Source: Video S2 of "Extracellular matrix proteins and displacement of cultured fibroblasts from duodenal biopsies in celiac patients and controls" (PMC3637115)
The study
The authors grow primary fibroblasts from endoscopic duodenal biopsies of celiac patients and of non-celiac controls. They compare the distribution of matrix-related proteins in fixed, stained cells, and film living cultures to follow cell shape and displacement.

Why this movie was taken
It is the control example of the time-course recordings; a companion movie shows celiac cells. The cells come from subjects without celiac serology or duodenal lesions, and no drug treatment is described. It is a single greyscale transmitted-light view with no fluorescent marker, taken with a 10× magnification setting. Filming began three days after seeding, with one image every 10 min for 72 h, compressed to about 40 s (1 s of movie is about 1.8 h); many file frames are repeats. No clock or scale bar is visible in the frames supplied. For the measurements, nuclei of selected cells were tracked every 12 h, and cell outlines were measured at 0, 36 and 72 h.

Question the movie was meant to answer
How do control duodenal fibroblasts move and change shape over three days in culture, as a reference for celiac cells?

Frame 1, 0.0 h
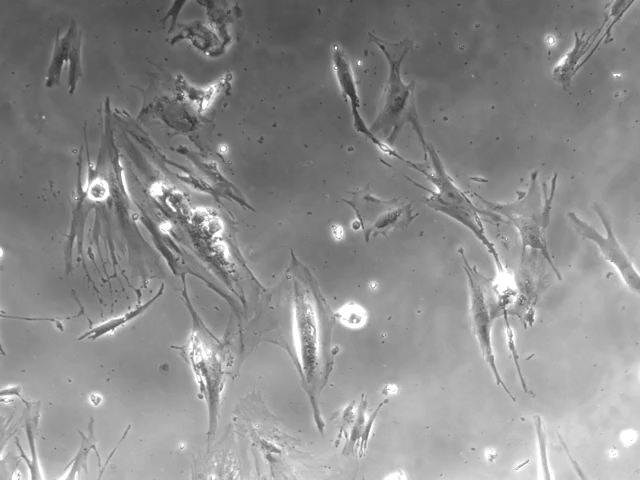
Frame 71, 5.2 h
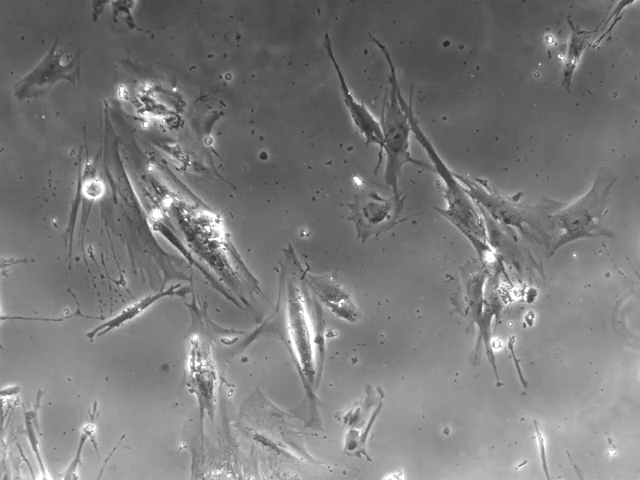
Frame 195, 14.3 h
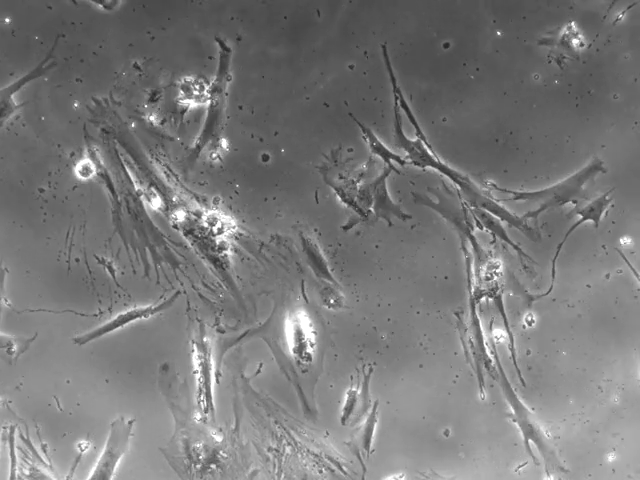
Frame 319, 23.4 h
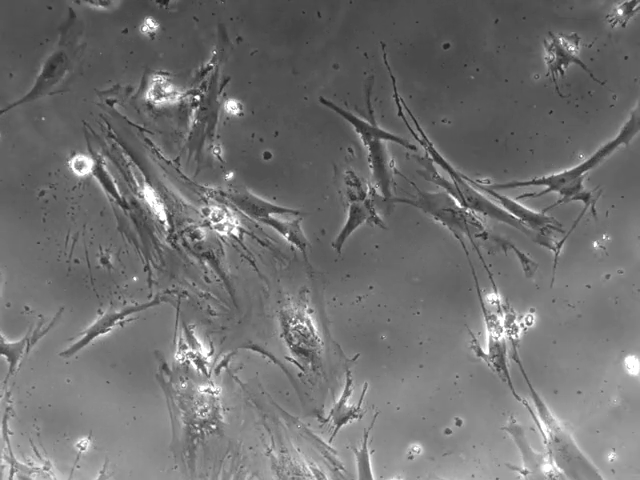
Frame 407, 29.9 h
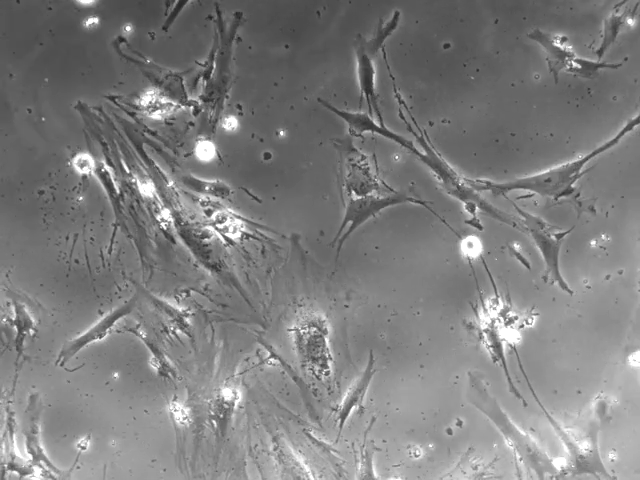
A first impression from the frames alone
A stranded piece of cytoplasm appears to keep changing shape for many hours after the fan cell withdraws. Seen: among the thin strands, a thicker dark branched fragment is separate by about 6-8 h. It is elongated and beaded at first, a spiky star by 14-18 h, and smaller and more compact at 20-25 h. The thin strands beside it change far less. Established: retraction can leave membrane-bound remnants, and anucleate cytoplasts can remain contractile for hours. Inference: this may be a shed, living cytoplast rather than inert residue, which the notes grouped with the strands. Cell remnants collapsing as adhesions fail is the simpler alternative.

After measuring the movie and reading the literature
Fibroblast scrap contracts, then lengthens toward a cell
In one film, one scrap of cytoplasm left on the dish by a withdrawing gut fibroblast pulled itself together over about 15 hours and then lengthened again towards the neighbouring cell edge; whether it was ever fully cut off from that cell, or lacked a nucleus, could not be tested.

What could not be tested comes first: no label shows whether this piece has a nucleus, is fully separated from its cell, or contracts actively. Everything below rests on one fragment in one control movie.

As the fan-shaped fibroblast draws back, it leaves strands on the dish, as fibroblasts commonly do (established). One piece among them behaves differently. During the first five hours it is not yet a single object: nodes on the strands thicken and run together while still joined to the cell. By about 8 h two thick lobes lie on the substrate without a thick link to a cell, and by 11 h they are one body about 60 um long.

The first reader's changes of shape are real. The body shortens to 20-23 um at 20 h and 10-16 um at 26 h; values at 13-19 h are too threshold-dependent to give a smooth course. The neighbouring strands and empty substrate keep much of their 9 h appearance (correlations 0.58 and 0.78 at 30 h), whereas the fragment region falls to 0.06. Drift was corrected and repeated images removed. The X-shaped arm at frame 165 is most likely a drifting rod.

After the reported window, from 26 h, the piece lengthens to 26-30 um at 30-32 h, its centre shifts about 20 px up towards the cell, and its lower end lifts off, leaving short strands. The upper end is clipped by the measured region, so its exact advance is not given. It stays as a rod at the cell edge until about 33 h, then is lost among incoming processes.

Two results count against an independent living fragment. Hourly gain and loss of dark pixels did not show protrusion above that of the strands. And a faint dotted line follows the path to the cell, above empty substrate on average, darkening along its length just as the piece lengthens. Its apparent gaps do not prove a break, since the visible left strand shows gaps too. The owner may have pulled the piece in. A shed living cytoplast is therefore only partly supported.

In the celiac movie, 0 of 2 candidates repeat the sequence: one small piece changes shape in place, another stays on a stalk.

The source paper follows nuclei and outlines; its text as read and Fig. 4 do not report the piece. Blebbisomes, fragments left attached after a retraction and also made by human colon fibroblasts, are the nearest known kind. Merging nodes and later lengthening towards a cell are what remains as new, in one case. Membrane, actin and DNA labels, with bleaching of the thread, would decide.

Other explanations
1. Never severed: a tethered part of the fan cell, contracted and later reeled in by its owner. About 40%, overlapping with the live-contractile reading. For: the dotted path, darkening from 26 h. Against: most contraction at 11-21 h runs along the piece's own long axis, oblique to the thread.
2. Passive elastic collapse of dead remnant as adhesions fail, perhaps later stretched by the cell: about 25%. For: most of the change up to 26 h is shortening, and no net protrusion was measured. Against: lengthening and shift after 26 h, unless a pull explains both.
3. Small nucleated cell or leukocyte: about 7%. Against: it assembles in view from strand nodes. 10x phase contrast cannot exclude a nucleus.
4. Drift, focus or codec artefact: under 3%; registered controls beside it are stable.

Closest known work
Nearest: PMC11906356 (opened by passages), blebbisomes. Same: in a single retraction part of the cell stays attached to the substrate, joined by a membrane nanotube that is then severed; the fragments average 10 um (up to 20 um), lack a definable nucleus and are motile; formed by normal human colon fibroblasts too. Differs: those bleb actively and were identified by organelle imaging; here the piece is spiky and up to about 60 um long, several nodes merge, and it later lengthens towards a cell. What is left as new is only that sequence, in one fragment.
PMC12540046 (opened): commentary on the above; persistence up to 72 h.
PMC11473597 (opened by passages): migrasomes (about 2 um) and retractosomes (50-250 nm) on retraction fibres; same setting, far smaller.
PMC4552846 (abstract only): needle-cut anucleate fragments of Dictyostelium and leukocytes bleb.
PMC7500557 (abstract only): enucleated cells and their mechanics; says some migration and polarization do not need the nucleus.
A search for classic work on autonomous cytoplasmic fragments returned nothing relevant; that literature is recalled, not tested.

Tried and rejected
First automatic tracking locked onto the fan cell; discarded. A second tracker lost the piece repeatedly; not used. The fixed-region measurement replaces them, with the limits given under observation. Hourly gain/loss counts did not show protrusion above the strands. The frame 165 arm was rejected as drifting debris. The thread test found the visible left strand by its mean contrast, but its weakest-link value was near or above zero even there in several hours, so it cannot prove a break.

